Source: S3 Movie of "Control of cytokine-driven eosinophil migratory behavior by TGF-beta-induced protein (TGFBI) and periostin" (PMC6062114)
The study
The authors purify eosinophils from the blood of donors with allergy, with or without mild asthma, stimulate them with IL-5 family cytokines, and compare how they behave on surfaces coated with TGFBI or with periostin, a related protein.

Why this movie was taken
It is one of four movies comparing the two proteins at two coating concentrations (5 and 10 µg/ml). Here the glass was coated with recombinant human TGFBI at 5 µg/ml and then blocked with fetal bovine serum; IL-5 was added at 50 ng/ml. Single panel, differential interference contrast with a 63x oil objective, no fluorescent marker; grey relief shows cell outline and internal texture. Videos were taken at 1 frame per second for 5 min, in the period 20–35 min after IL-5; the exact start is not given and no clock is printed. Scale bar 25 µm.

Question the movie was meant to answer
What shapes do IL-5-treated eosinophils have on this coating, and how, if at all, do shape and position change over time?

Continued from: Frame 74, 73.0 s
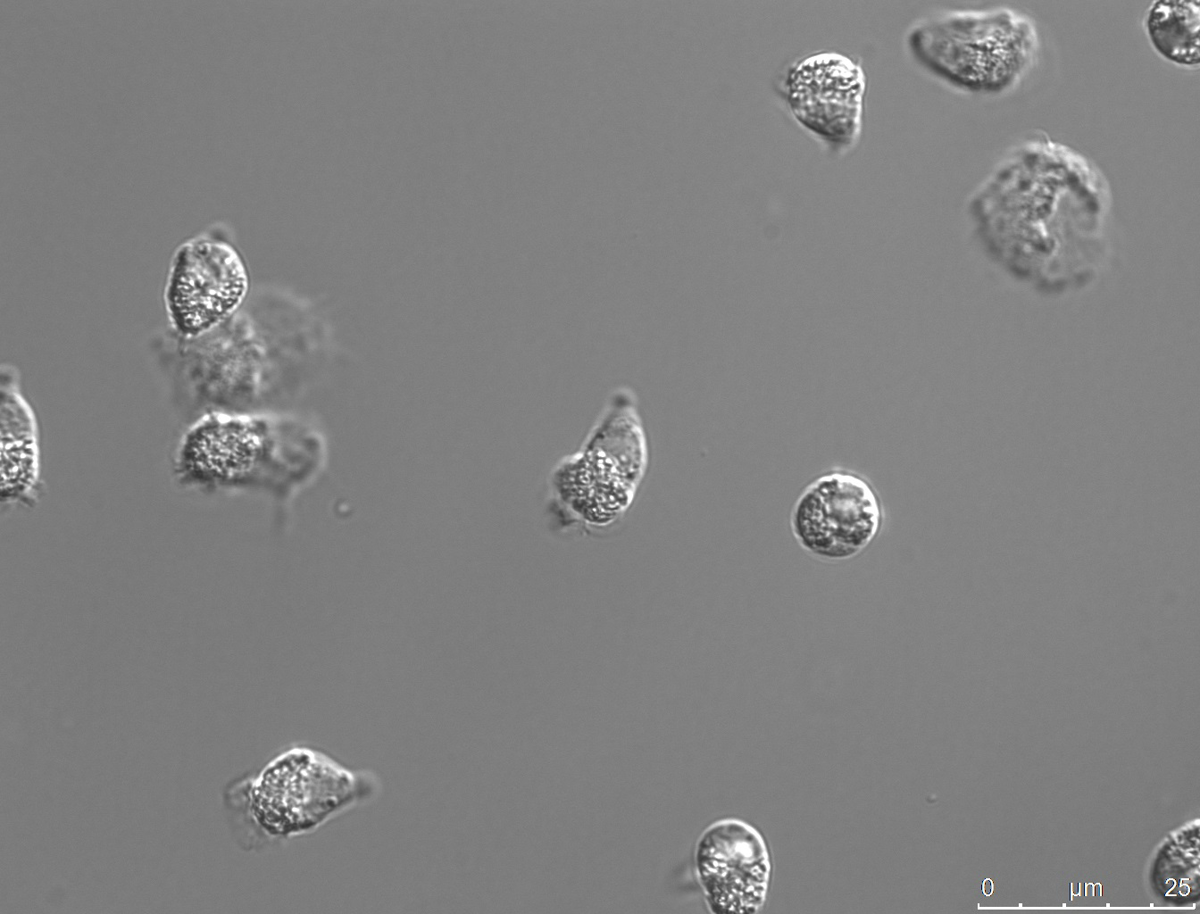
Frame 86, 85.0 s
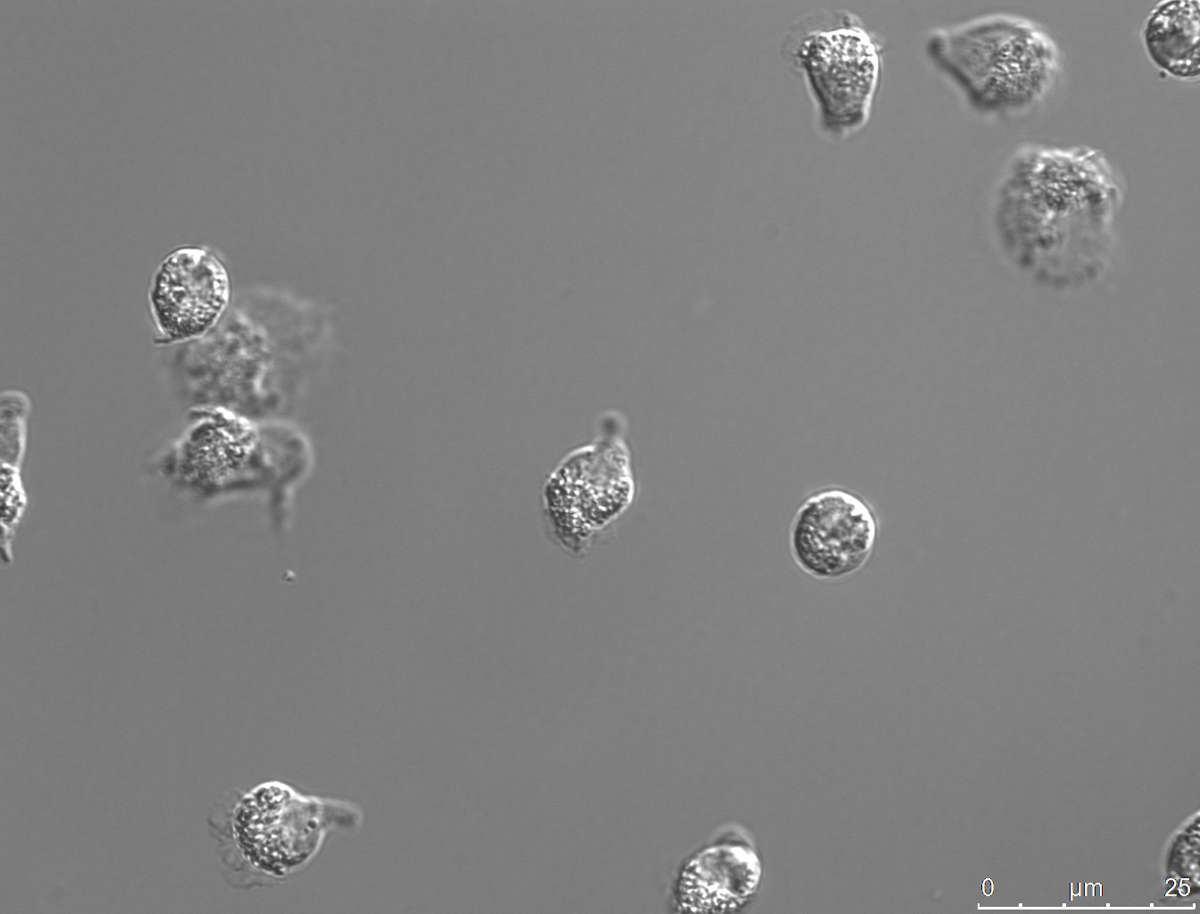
Several eosinophils now move in different directions, which a single fluid drift cannot explain; active crawling is the likelier account for at least some of them. One upper-edge cell fans out a ruffled veil at its broad end from about 79 s. Its front and tapered rear both advance about 3 µm toward the veil, against the round cell's 2 µm slide. Its neighbour moves 2–3 µm sideways, trailing a new blunt taper. The formerly spiky cell advances its veil about 2 µm as its rear narrows to a slim tail and its body rounds up, probably through rear contraction with actin-driven protrusion ahead.

The central cell pinches a neck behind its bead again and loses its side bulge, and the lowest cell pinches off a smooth cap, so necked knobs recur.

The lone broad cell retracts one margin by 2–3 µm and advances the other less, so my view that spread cells hold position no longer fits. The pair's lower cell also draws in its sheet and forms ruffles on its granular side, while its strand stays fixed.

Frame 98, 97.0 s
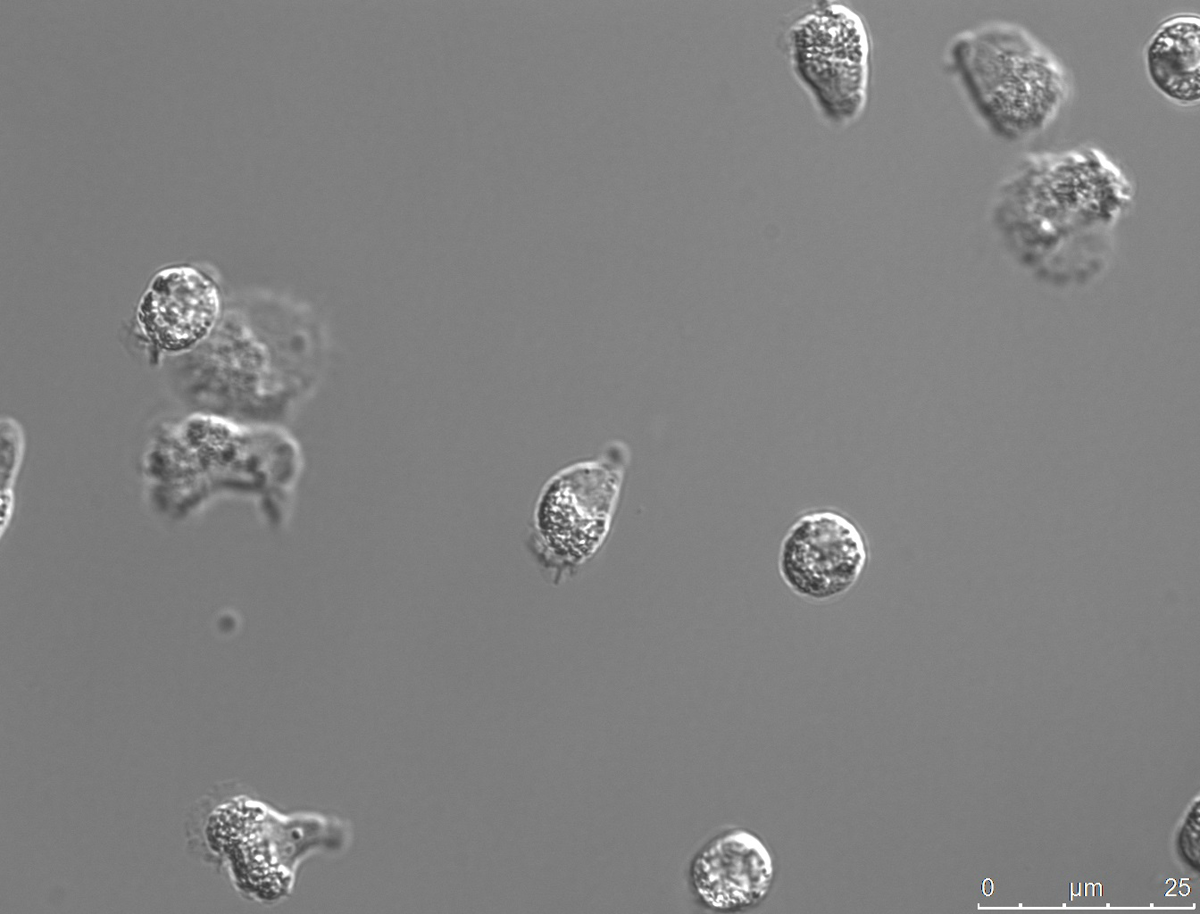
The eosinophils keep redistributing granules and cortex, and polarity still changes faster than most cells travel. The formerly spiky cell crowds its granules into a curved front band from about 89 s and pushes out a side lobe, leaving a granule-poor cone that widens into the tail. Its veiled front advances about 2 µm, probably through continued actin protrusion. The central cell also sorts its granules toward its fringe, which grows finger-like processes, but its 3 µm shift matches the round cell's unchanged slide, so its movement may be drift despite clear polarity.

The lowest cell draws in its smooth cap, rounds up and moves 1–2 µm against that slide, so losing a knob need not stop movement.

The pair's lower cell bends into an arch as its granules disperse and a second leg forms. The old strand's tip stays put while the margin retracts, supporting a local attachment. The lone broad cell gathers granules toward a ruffled edge, but its opposite margin now holds, so its retraction was intermittent.

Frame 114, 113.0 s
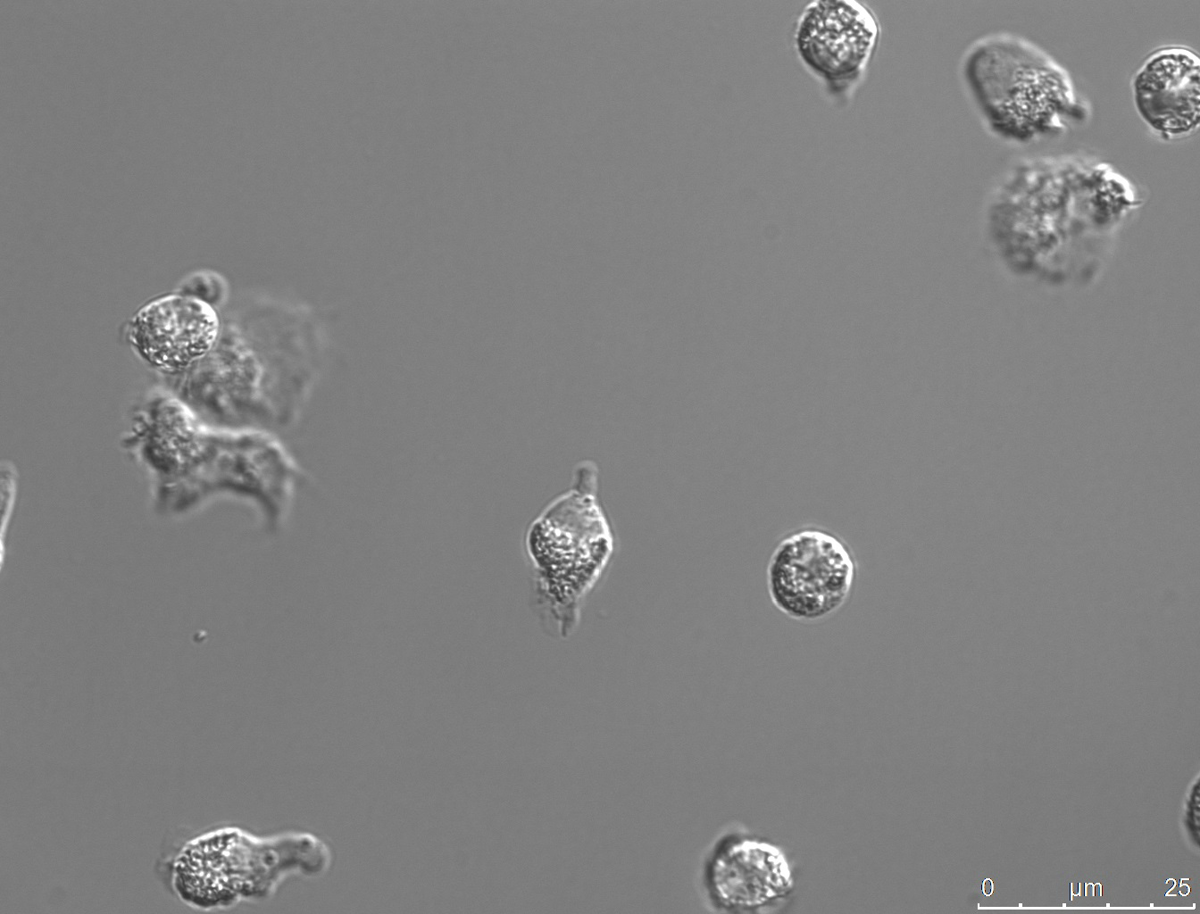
Polarized eosinophils extend and draw in their two ends independently, so shape still changes more than position. The central cell lengthens from roughly 16 to 20 µm as its knob becomes a narrow stalk and its fringe tapers into a pointed lobe. That tip advances about 6 µm against the round cell's unchanged 2–3 µm slide, and granules follow into its base. Drift alone, my reading at 97 s, no longer fits; actin-driven protrusion probably adds to it.

The formerly spiky cell withdraws its side lobe and packs its granules into a compact oval by about 110 s. Its front gains nearly 4 µm and its tail follows by 2–3 µm, but part of that matches the drift. The upper-edge cell moves about 2 µm against the drift as its rear pinches into a small knob, and the lowest cell also resists it, so both are probably crawling.

The pair's lower cell shifts its granules into a raised lump at one shoulder from about 108 s while its legs hold, again suggesting contraction over an attached base. The lone broad cell likewise gathers granules at its now spiked edge.

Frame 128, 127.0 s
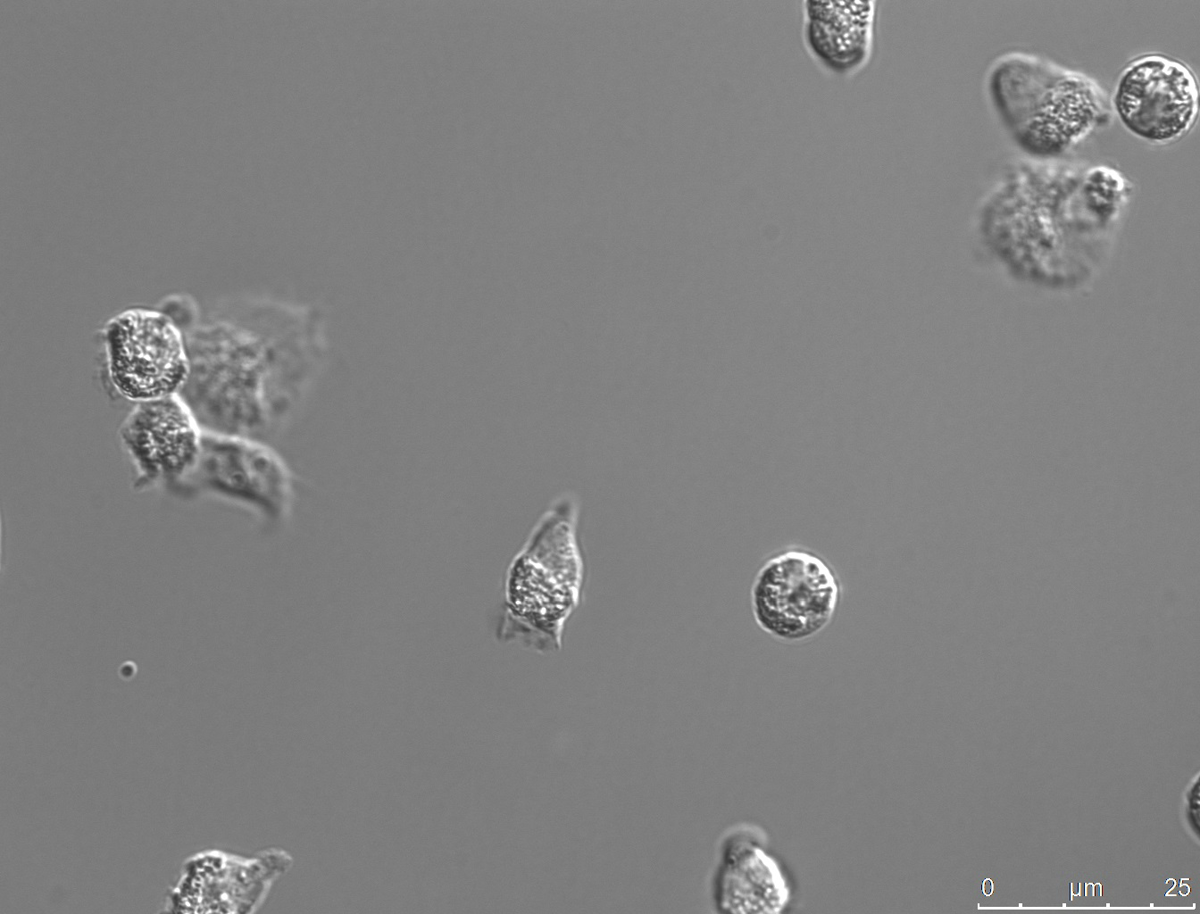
The central eosinophil now brings up its rear after the previous stretch, an extend-then-contract cycle typical of amoeboid crawling. It sorts its granules behind a sharp boundary by about 118–120 s, then draws its stalk into a smooth cone. Its rear tip moves about 5 µm but its front only about 2 µm, while its pointed tip gives way to a forked fringe. The round cell slides nearly 3 µm, so drift still carries part of this. A second round cell moves similarly near the upper edge, which strengthens the drift reading for unpolarized cells.

Both polarized upper-edge cells depart from that drift by 3–4 µm. One moves against it, absorbing its rear knob as it goes; the other moves across it, its granules packed on the leading side, so crawling is likely. The formerly spiky cell shortens its tail by about 4 µm, and the lowest cell regrows its smooth cap.

The pair's lower cell withdraws one leg and rounds its granule lump into focus, probably by contraction, while its other leg stays attached. A separate overlying cell cannot be excluded. The cell above slides into contact with that lump by about 120 s.

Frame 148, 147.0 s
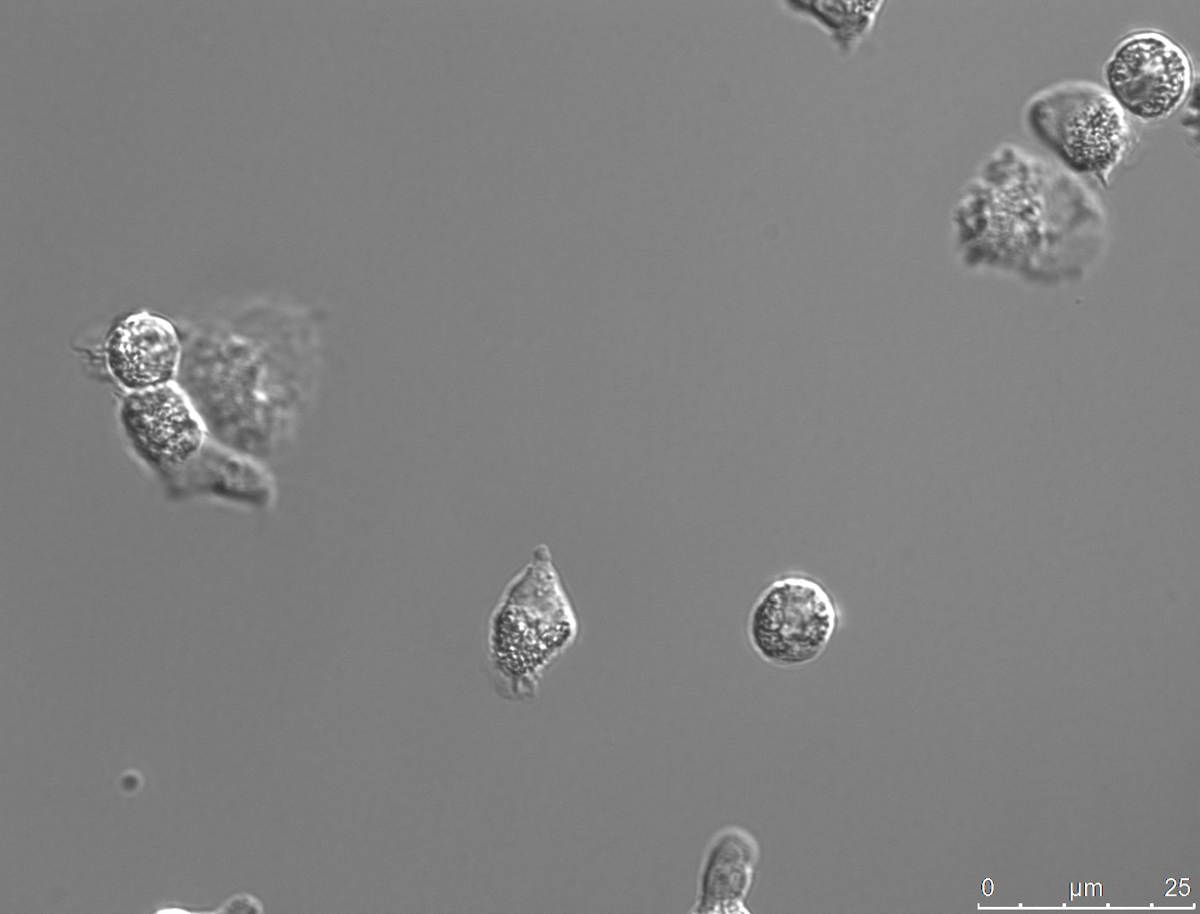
The eosinophils now show their clearest net movement, probably actin-driven crawling with rear retraction. The central cell's granules flow forward into its forked fringe until about 140 s, then a small new veil appears ahead while the rear narrows into a necked knob. Both ends advance nearly 6 µm, twice the isolated round cell's 3 µm slide. The formerly spiky cell brings its tail tip forward about 7 µm as its body leaves the field, too far for that drift alone.

The lowest cell stretches its cap into a smooth cylinder while the tip barely moves, so the rear probably lags behind the body.

The lone broad cell lets the granule lump at its spiked edge disperse by about 135 s, so it too gathers and releases. It then moves about 3 µm sideways toward its other side, granules massed at that advancing margin, so spread cells can also translocate. The pair's lower cell retracts its remaining leg by about 2 µm as its granular body smooths over. The cell above rounds up and shows thin processes at its free edge, possibly filopodia or retraction fibres.

The second round cell now moves against the drift, perhaps pushed by its advancing neighbour, so my 127 s drift support from it was weak.

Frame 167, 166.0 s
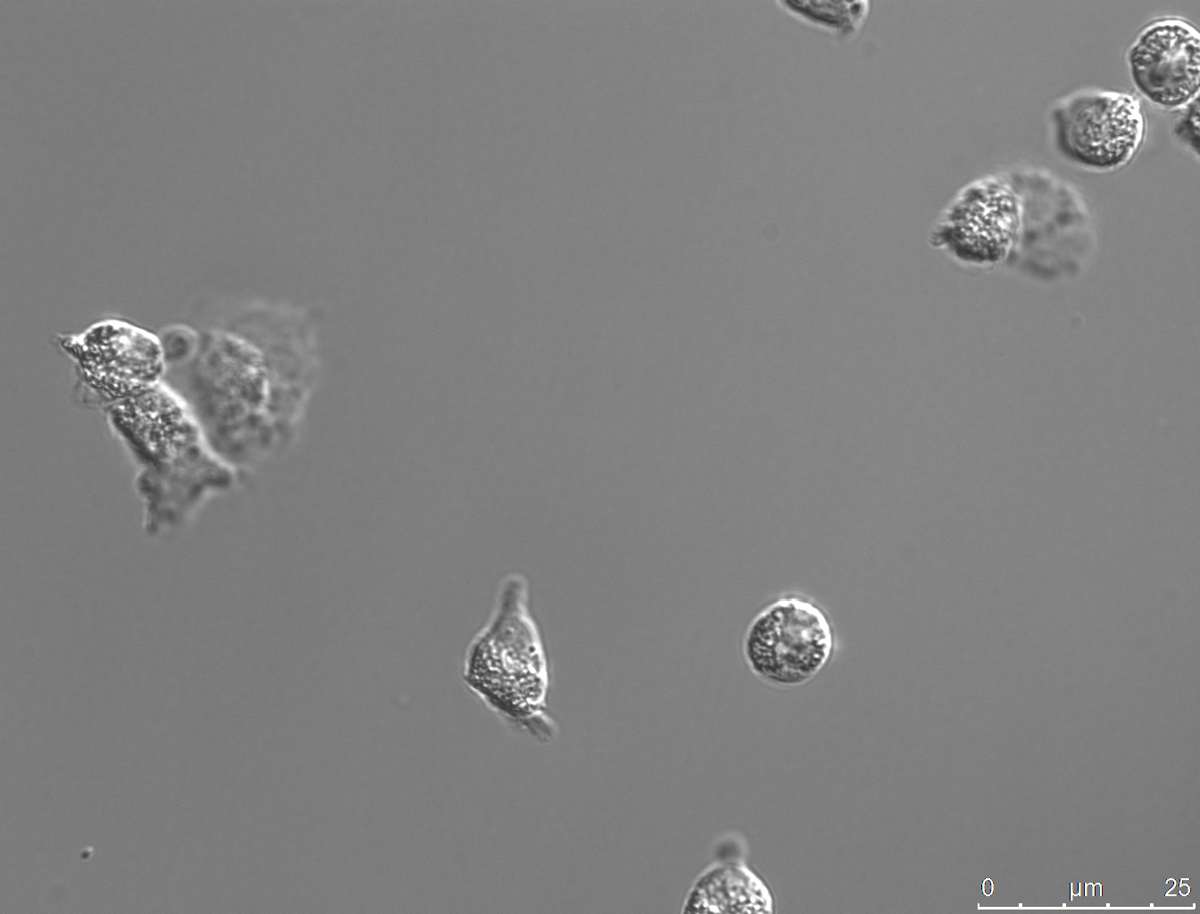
The lone broad eosinophil now contracts as the pair's lower cell did. From about 153 s its granules leave the sheet and form a sharp mass behind a pointed process. That margin advances about 2.5 µm by 157 s and then holds, while the opposite one retreats 1–2 µm, suggesting actomyosin contraction over a still attached, granule-poor sheet.

The pair's lower cell redirects its protrusion: one leg shortens by about 4 µm while another extends a similar distance. Its lump spreads continuously into the sheet, making the separate overlying cell I considered at 127 s unlikely. The cell above elongates toward a spike and grows a 4 µm bead opposite, so rounding did not end its polarity.

The central cell advances about 5 µm at both ends, against the isolated round cell's 2–3 µm, consistent with crawling. Its fork becomes one sideways process, perhaps a turn beginning.

The lowest cell's granules move into its smooth cylinder, leaving a small knob. With its tip nearly fixed, this weakens my reading of a lagging rear. The polarized cell beside the second round cell rounds up and fills its smooth zone with granules.

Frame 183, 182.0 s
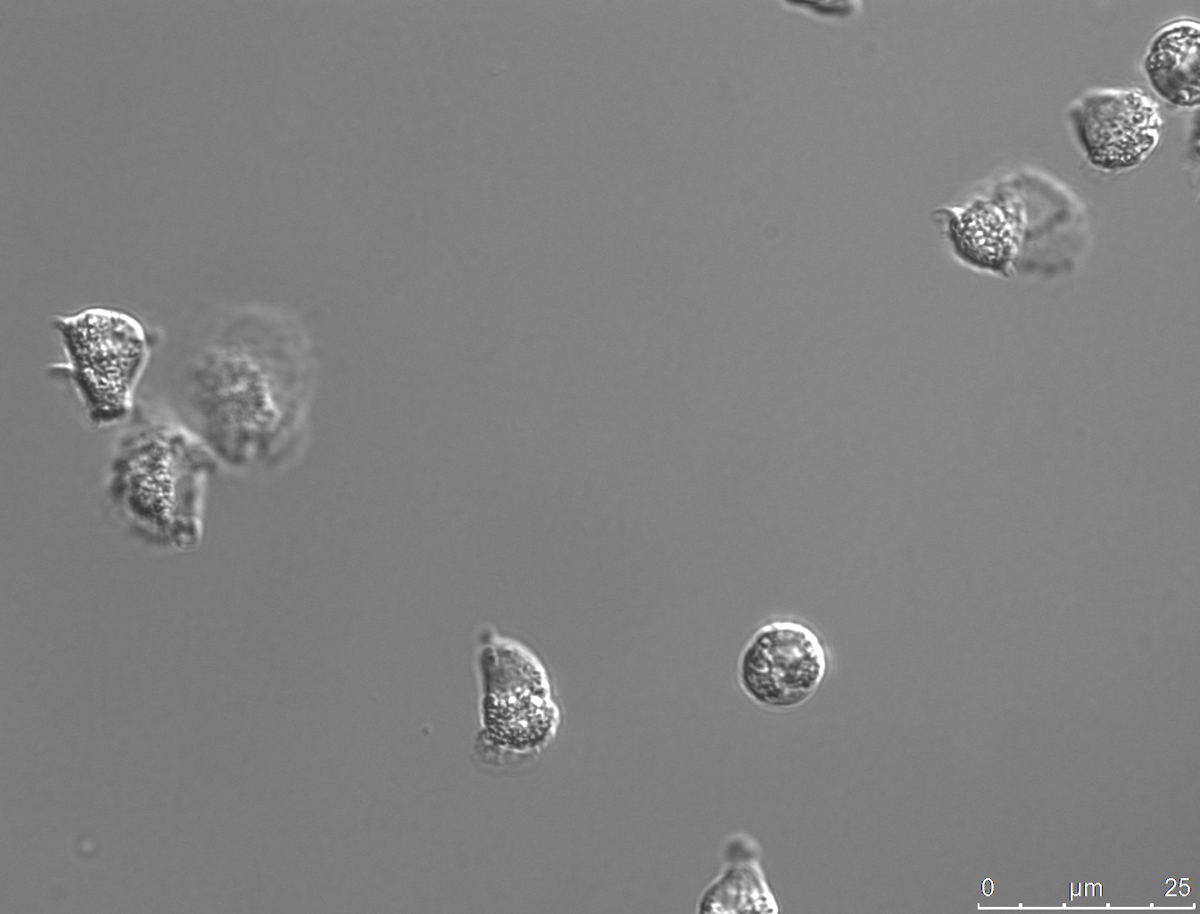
The central eosinophil advances again, but not along the sideways process I took for the start of a turn. That process is absorbed by about 179 s, and a broad, thin veil opens on the other side of the front, suggesting that new actin protrusion replaces the old. Its rear gains about 6 µm as the smooth stalk shortens, and its front gains about 4 µm, against the isolated round cell's 2–3 µm slide, consistent with crawling plus drift.

The pair's lower cell pours its granules from the lump into its formerly granule-poor sheet from about 171 s, shifting the granule mass about 6 µm, while a corner stays linked toward its spread neighbour. The sheet can therefore be refilled as well as drawn in. The cell above draws in its bead and extends a granule-filled taper, its old spike nearly fixed.

The lone broad cell stays contracted, its sheet margin holding as a new corner spike forms. The lowest cell narrows to a cone behind a nearly fixed knob, reviving the lagging-rear reading. The second round cell and its neighbour shift together by about 2 µm, still consistent with pushing.

